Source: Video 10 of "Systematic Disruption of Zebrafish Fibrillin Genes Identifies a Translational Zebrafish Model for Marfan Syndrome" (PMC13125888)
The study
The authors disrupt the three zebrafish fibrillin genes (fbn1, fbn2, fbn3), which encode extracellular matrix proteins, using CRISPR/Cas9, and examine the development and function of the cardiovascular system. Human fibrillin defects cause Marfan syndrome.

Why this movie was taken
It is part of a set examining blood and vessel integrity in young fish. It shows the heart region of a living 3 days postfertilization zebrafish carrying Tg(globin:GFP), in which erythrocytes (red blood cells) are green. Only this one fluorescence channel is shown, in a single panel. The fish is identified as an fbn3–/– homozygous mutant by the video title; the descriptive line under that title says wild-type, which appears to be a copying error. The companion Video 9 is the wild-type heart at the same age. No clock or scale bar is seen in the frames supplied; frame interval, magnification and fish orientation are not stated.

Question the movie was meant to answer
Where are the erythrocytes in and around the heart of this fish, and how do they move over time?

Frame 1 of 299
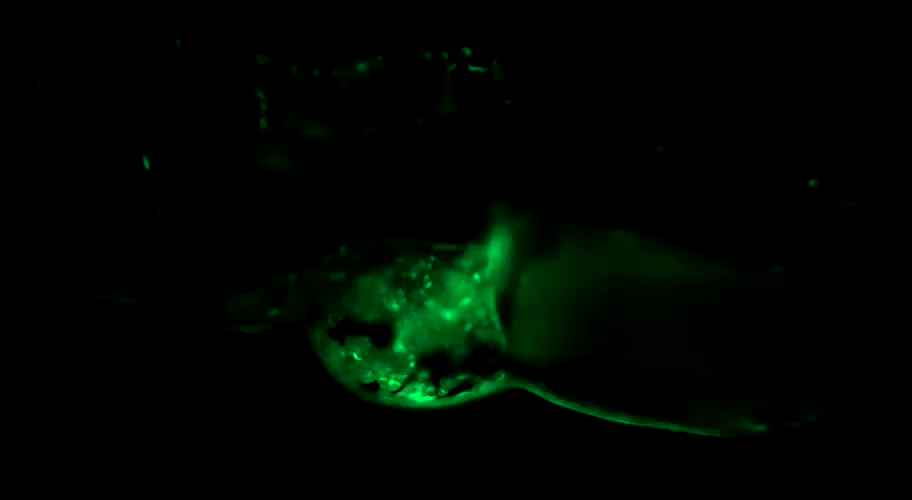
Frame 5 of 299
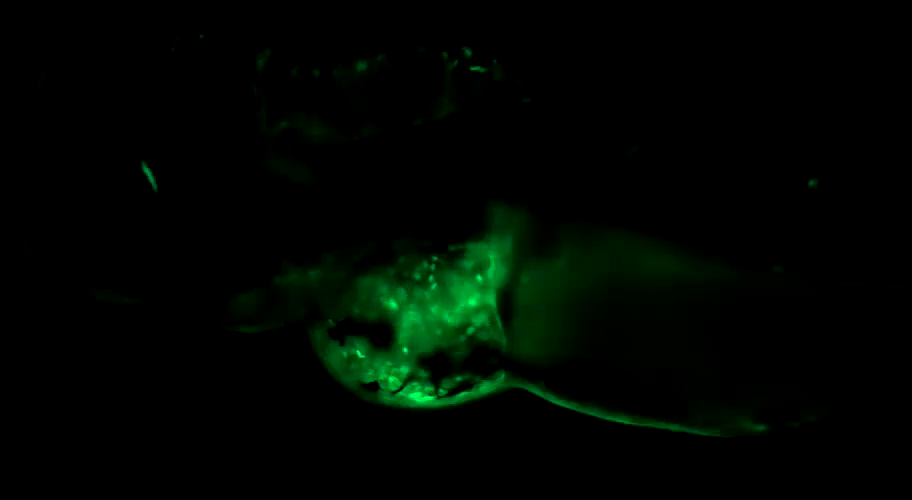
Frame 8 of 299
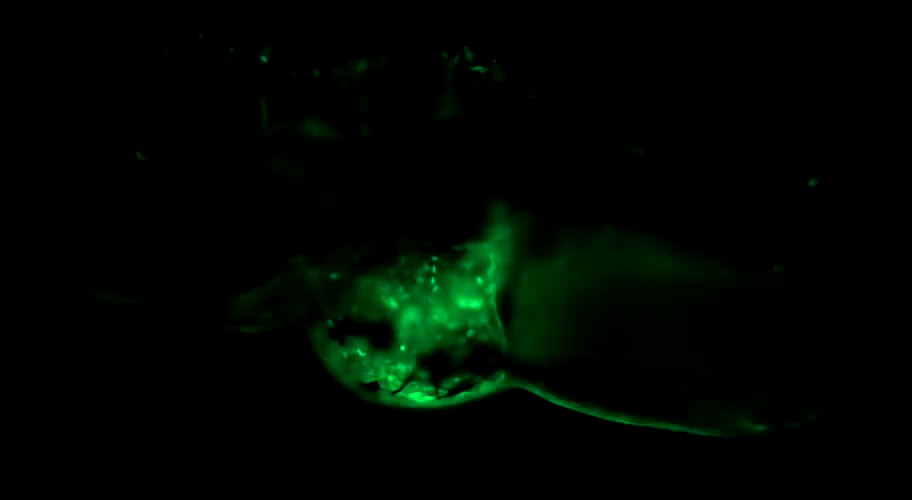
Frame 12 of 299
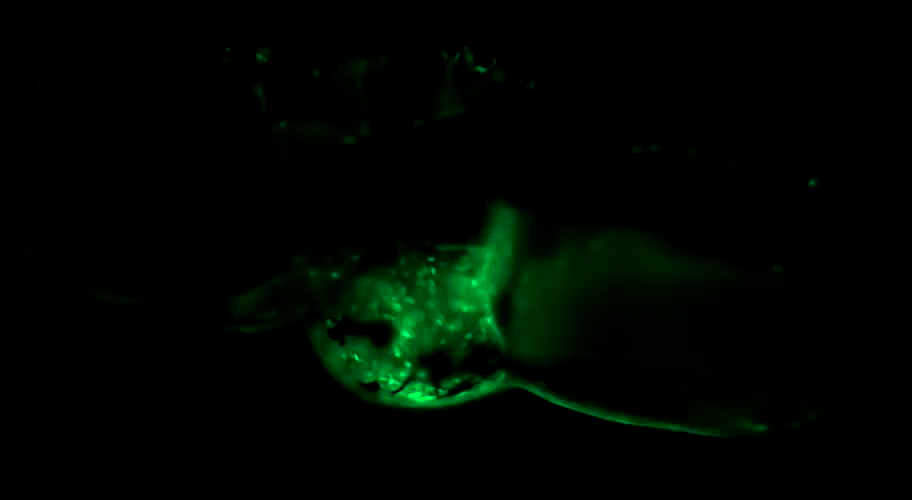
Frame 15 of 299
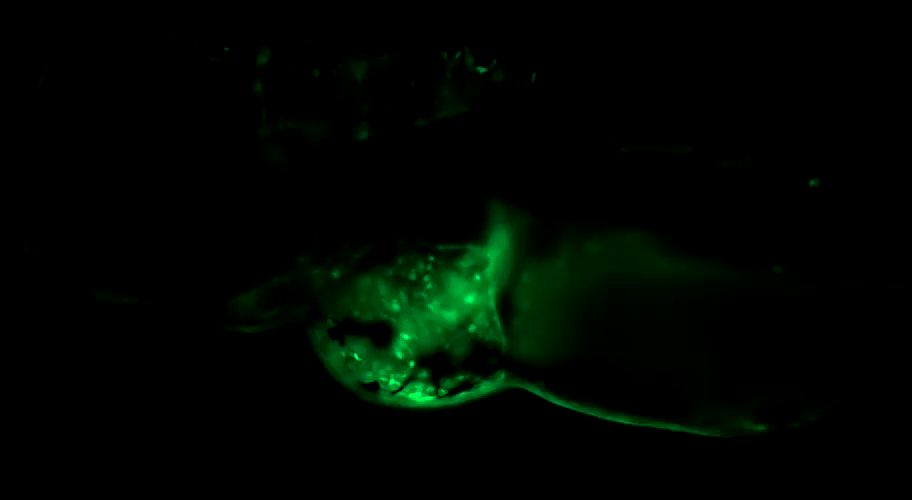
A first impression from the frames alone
Large swings in atrial signal but sparse output suggest much blood may slosh back at the venous inlet. The inlet and deep region brighten and dim strongly in every beat, yet only scattered cells appear in the head and trunk. The venous band widens and brightens as the probable atrium empties and narrows as it refills. That pattern could mean backflow from the atrium into the vein, so part of each stroke goes to and fro instead of forward. Simple backing up of returning blood, wall movement, or displacement of loose cells overlying the atrium could give the same signal. Backflow would link a structural heart defect to poor circulation in a way that leakage alone does not.

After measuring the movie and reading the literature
Blood briefly reverses into vein each heartbeat
In the one fibrillin-3 mutant fish filmed, blood in the large vein feeding the heart appears to be pushed a short way backwards at nearly every heartbeat, which was not seen in the one normal fish filmed the same way.

Missing tests first: there is one mutant and one wild-type heart movie, so nothing here shows that fibrillin-3 loss causes the effect. Mild mutants, siblings and fish with edema of other cause are not available, and flow in veins farther upstream was not measured.

The first reader saw the vein at the yolk's front edge brighten as the probable atrium emptied, and guessed that blood sloshes back. The brightening is real; the vein does not widen.

Both movies contain duplicated frames, leaving 200 unique frames each and 9-10 per beat. Upper vein signal peaks as the mid-heart region (probable atrium) collapses and the deeper region (probable ventricle) fills.

Brightness cannot tell backflow from pile-up, so I measured direction. Aligned on the fall of mid-heart signal, profiles along the vein shift backward in 17 of 18 usable intervals, against 1 of 19 in the wild type. Optical flow is backward in 20 of 20 mutant beats and forward on average at every wild-type phase. Blob tracks are weaker: 14 of 23 steps backward, 2 forward, 7 nearly still, against 6 of 23 backward in a noisy wild-type comparison. One isolated clump arrives from upstream, pauses, steps back about 6 pixels, then enters the heart. It goes beyond the pause that would have refuted the idea, but it is a single clump.

Tissue motion does not explain this: the yolk face does not move up with the blood, and a slow object beside the vein shows no back-step. Pile-up of returning blood probably contributes and remains the main rival.

The reversal looks small, about 10% of the clump's forward path, although optical flow gives a 52% ratio that I distrust because it underestimates fast steps. Head and trunk signal is about three-fold below the wild type, and the heart region holds a large unchanging pool, which fits the leakage the authors report. Reflux as the main cause of poor circulation is not supported.

The paper uses this movie only for leakage and reports regurgitation in a few adults. I viewed Figures 3 and 4 and the legend, not the image, of Supplemental Figure 6. Beat-locked reversal is known inside normal embryonic hearts and at the venous pole of adult nr2f1a mutants. What is left as new is the site and the mutant, in one fish. High-speed imaging of several severe mutants, mild mutants and siblings would decide.

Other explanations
1. Damming: returning blood only stops and piles up while the atrium contracts. For: the clump waits 2-3 frames and cells arrive from upstream; 7 of 23 blob steps at the trigger are within 1 px. Against: 14 of 23 blobs, and the isolated clump, move back. About 18% as the whole explanation; very likely part of it.
2. Wall or tissue movement. For: the heart pulls the yolk face sideways each beat. Against: at the trigger the yolk face moves x -0.53, y +0.17 px, opposite in y to the blood; a slow object beside the band shows no 5 px back-step across its beats; yolk edge and ventral line are still. About 4%.
3. Loose pericardial cells over the atrium. Against: the upper band lies above the cell-filled sac and the clump enters from upstream. About 2%; may add signal lower down.
4. Sampling or compression artefact. Against: WT has the same frame duplication without the reversal. About 1%.
5. Not a rival to the reversal but to its cause: ordinary reflux of a young heart, or reflux from any edema. One WT fish cannot exclude the first and no control tests the second.

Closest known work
Nearest opened: PMC2773122 (Vermot 2009, passages). Normal zebrafish embryos have reversing flow, most pronounced at the AV canal on days 2-3, at times visible in atrium and ventricle. Same: beat-locked reversal of erythrocytes. Differs: intracardiac, not the vein feeding the heart; no fibrillin mutant.
PMC10485058 (nr2f1a mutants, passages): retrograde flow from ventricle to sinus venosus in adult mutants, never in WT. Same: reflux at the venous pole. Differs: adult, echocardiography, effectively no atrium, another gene.
PMC13125888 (source, passages): adult valve regurgitation, larval leakage and detachment.
Left as new: beat-locked reversal in the inlet vein of one 3 dpf fbn3 mutant. The original puff daddy and scotch tape papers were not found by my search and not read; they may describe it.

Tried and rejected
Measurements against or weakening the reading: (a) band width does not increase; (b) optical flow gives a back/forward ratio of 52%, in conflict with about 10% from the clump; (c) blob tracks: 2 of 23 forward at the trigger, 5 of 24 one interval earlier, and 4 of 14 'back' two intervals after, when flow should be forward; (d) WT blobs 'back' in 4-8 of 17-24 at every phase; (e) profile matches hit the search limit in 9 of 12 and 10 of 18 two and three intervals after the trigger, so forward path is uncertain; (f) the minimum-flow test (below -0.3 near the trigger) passed in 17 of 20, not 20; (g) the threshold front gave irregular intervals (7-16 frames late in the movie) and cannot separate pile-up from flow; (h) first profile match without phase gave 34 of 184 backward in the mutant and 16 of 175 in WT, the latter with median -16 at the search limit; (i) the WT trigger used a different box, so phases are only roughly equivalent, but no WT phase bin was negative on average.

